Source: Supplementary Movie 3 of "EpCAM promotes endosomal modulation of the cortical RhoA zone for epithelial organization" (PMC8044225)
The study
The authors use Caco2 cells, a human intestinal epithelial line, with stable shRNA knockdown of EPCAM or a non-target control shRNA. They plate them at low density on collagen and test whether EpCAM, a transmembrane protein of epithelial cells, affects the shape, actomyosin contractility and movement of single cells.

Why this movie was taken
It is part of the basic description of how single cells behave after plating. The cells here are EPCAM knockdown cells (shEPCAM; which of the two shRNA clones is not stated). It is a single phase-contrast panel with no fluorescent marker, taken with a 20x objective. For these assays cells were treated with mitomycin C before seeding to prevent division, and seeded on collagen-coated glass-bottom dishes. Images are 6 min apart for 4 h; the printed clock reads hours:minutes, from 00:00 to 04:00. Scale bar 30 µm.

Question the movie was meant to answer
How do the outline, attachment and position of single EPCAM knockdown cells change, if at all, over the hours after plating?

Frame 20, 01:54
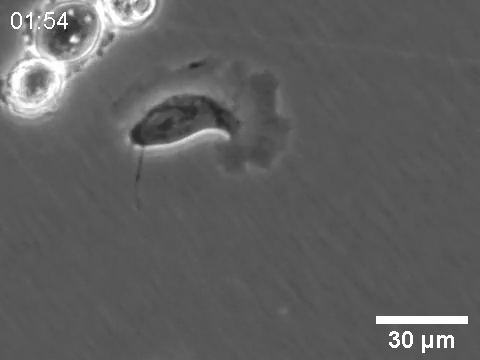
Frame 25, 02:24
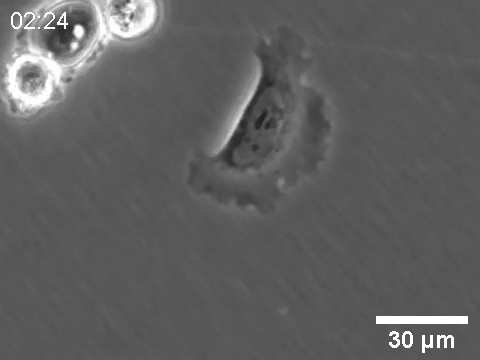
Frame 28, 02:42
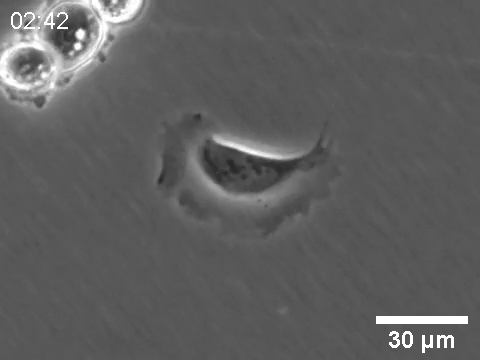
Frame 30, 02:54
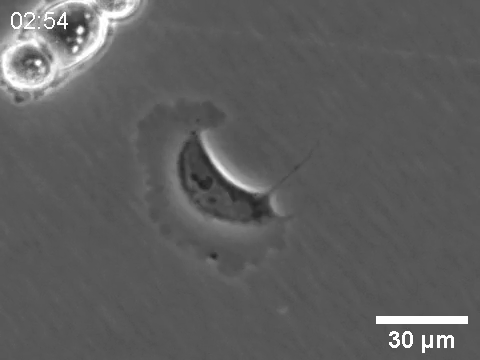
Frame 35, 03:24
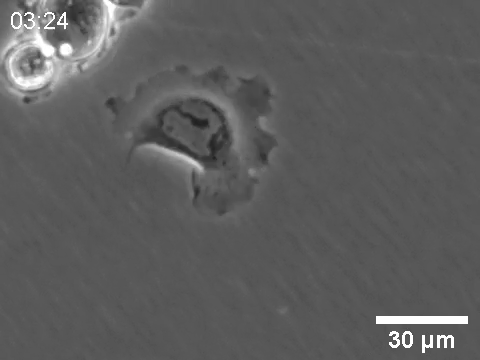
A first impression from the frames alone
A lone EpCAM-depleted cell turns clockwise without reversing, about 1.7 turns in about 2 h. Seen: from 01:54 the concave rear and the nucleus-bearing body rotate in one direction only, by roughly 600° in total, through successive steps with no clear reversal. Known: Caco2 cells and other cells can show actomyosin-dependent chirality, and contractile-cell models can circle without built-in handedness. Inference: either the cell has a handed cytoskeletal bias, or a random left-right asymmetry of its rear has become locked in. The second needs no chirality. One cell cannot separate them, and the viewing side is not stated.

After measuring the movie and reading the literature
One crescent cell circles clockwise around its nucleus
One filmed intestinal cell lacking EpCAM turned clockwise for about two and a half hours without turning back, and in one 42-minute stretch its front and back swung round by more than half a turn while its nucleus kept facing the same way.

What cannot be settled comes first: one cell, no marker, and no stated viewing side cannot tell a handed cytoskeleton from a random asymmetry that became locked in. Scoring many crescents, inhibitors and a reversing cell would be needed; none is in these movies.

What is seen is solid. A lone EpCAM-depleted Caco2 cell opens into a crescent that creeps without turning, then circles. The bright halo of its concave rear gives an angle that is flat from 00:48 to 01:24 and then advances clockwise on the screen in 26 of 26 steps to 04:00, by 708 degrees. Over the frames the first reader named it advances a little over 600. Drift is negligible and no frames repeat.

One part of the description needs correcting. The body outline turns, but the nucleus does not always turn with it. Between 02:48 and 03:30 the rear swung 218 degrees while the nucleolar pattern turned about 6, and matching at the rear's own angle was worse in 7 of 7 steps (visible). In the other readable stretch, 02:06 to 02:30, the nucleus mostly followed: 56 of 81 degrees. The last step, at 03:54 to 04:00, also matched well and showed the nucleus turning. So the nucleus slips for a time; it is not fixed.

With the front drawn upward, the early crescent is near symmetric. Later the lamella mostly hooks round the right end, with a tail on the left: the index is positive in 18 of 22 frames. I infer that protrusion advances at one horn while the other retracts. The asymmetry is not clear before turning starts, so cause is untested. A contractile model without handedness shows the same sequence (PMC5705165).

Isolated Caco-2 nuclei rotate clockwise, but in round cells and at about 50 degrees per hour (PMC12387757), against about 270 for polarity here. In the control movie, two readable cells turned opposite ways, one after touching a neighbour. A floating cell passed close as turning began and may have set the sign.

The paper says C-shaped knockdown cells 'spun around', citing this movie. Fig. 1 and Supplementary Figs 1 and 2 do not plot direction, angle or nuclear orientation; the other figures were not viewed. None of the four other movies opened holds a second circling crescent. This is a measured case of a reported and generally known behaviour. The slipping nucleus is the only part I did not find in print, and it rests on one stretch of one cell.

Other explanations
Handed cytoskeleton (about 20%). For: isolated Caco-2 nuclei rotate clockwise seen from above, none counter-clockwise (PMC12387757); the direction on screen is the same; the nucleus here also turned clockwise over frames 22-26 (+56 deg in 24 min). Against: that is intracellular rotation in round cells at about 50 deg/h, while polarity here turns about 270 deg/h; in frames 29-36 the nucleus turned +6 deg where 50 deg/h predicts about 35; 2 readable control cells turned oppositely. Viewing side unknown, so not excluded.
Outside trigger that set the sign (about 15%). For: a floating cell passes near at frames 15-17, as turning starts; neighbours lie upper left. Against: it is gone by frame 18 and turning lasts over 2 h more.
Chance run or selection (about 10%). For: one movie chosen by the authors. Against: 26 of 26 same-sign steps. Drift and repeated frames are excluded as causes.

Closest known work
Nearest: PMC8044225 (source, opened in passages): same cell described as spinning; no sign, angle or nucleus.
PMC5705165 (Nickaeen 2017, opened in passages): a contractile model cell moves straight, its rear dips, symmetry is lost and it locks into rotation with radius near cell size; it says keratocytes often switch from straight to circular paths. Same sequence; differs as a model, with no nucleus reported in the passages read.
PMC12387757 (eLife 2025, opened in passages): isolated Caco-2 on collagen, clockwise nuclear and cytoplasmic rotation about 50 deg/h, migrating cells excluded. Same line and substrate; differs because here the whole outline turns and the nucleus lags.
Seen as abstracts only, not opened: PMC6373915 (nuclear orientation against Golgi position in polarised motility), PMC7195445 (front-rear polarity of the nucleus), PMC6050267 and PMC12582641 (rolling stress fibres in keratocytes, a different rotation).
Left as new: the turning measured in this cell, and a nucleus that did not turn with polarity in 1 of 2 readable stretches.

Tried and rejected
First segmentation merged the cell with neighbours; replaced by the halo angle. Control cell M in Movie 1 dropped: it touches cell L and later rounds up. Nuclear registration in frames 26-29 and 37-41 not used: poor or jumping matches, apart from step 40-41 (0.93), which shows the nucleus turning and counts against a fixed nucleus. No claim is made of a full turn round a still nucleus. Dark-body offset gave no consistent side. The sign-flip test is not evidence of chirality.

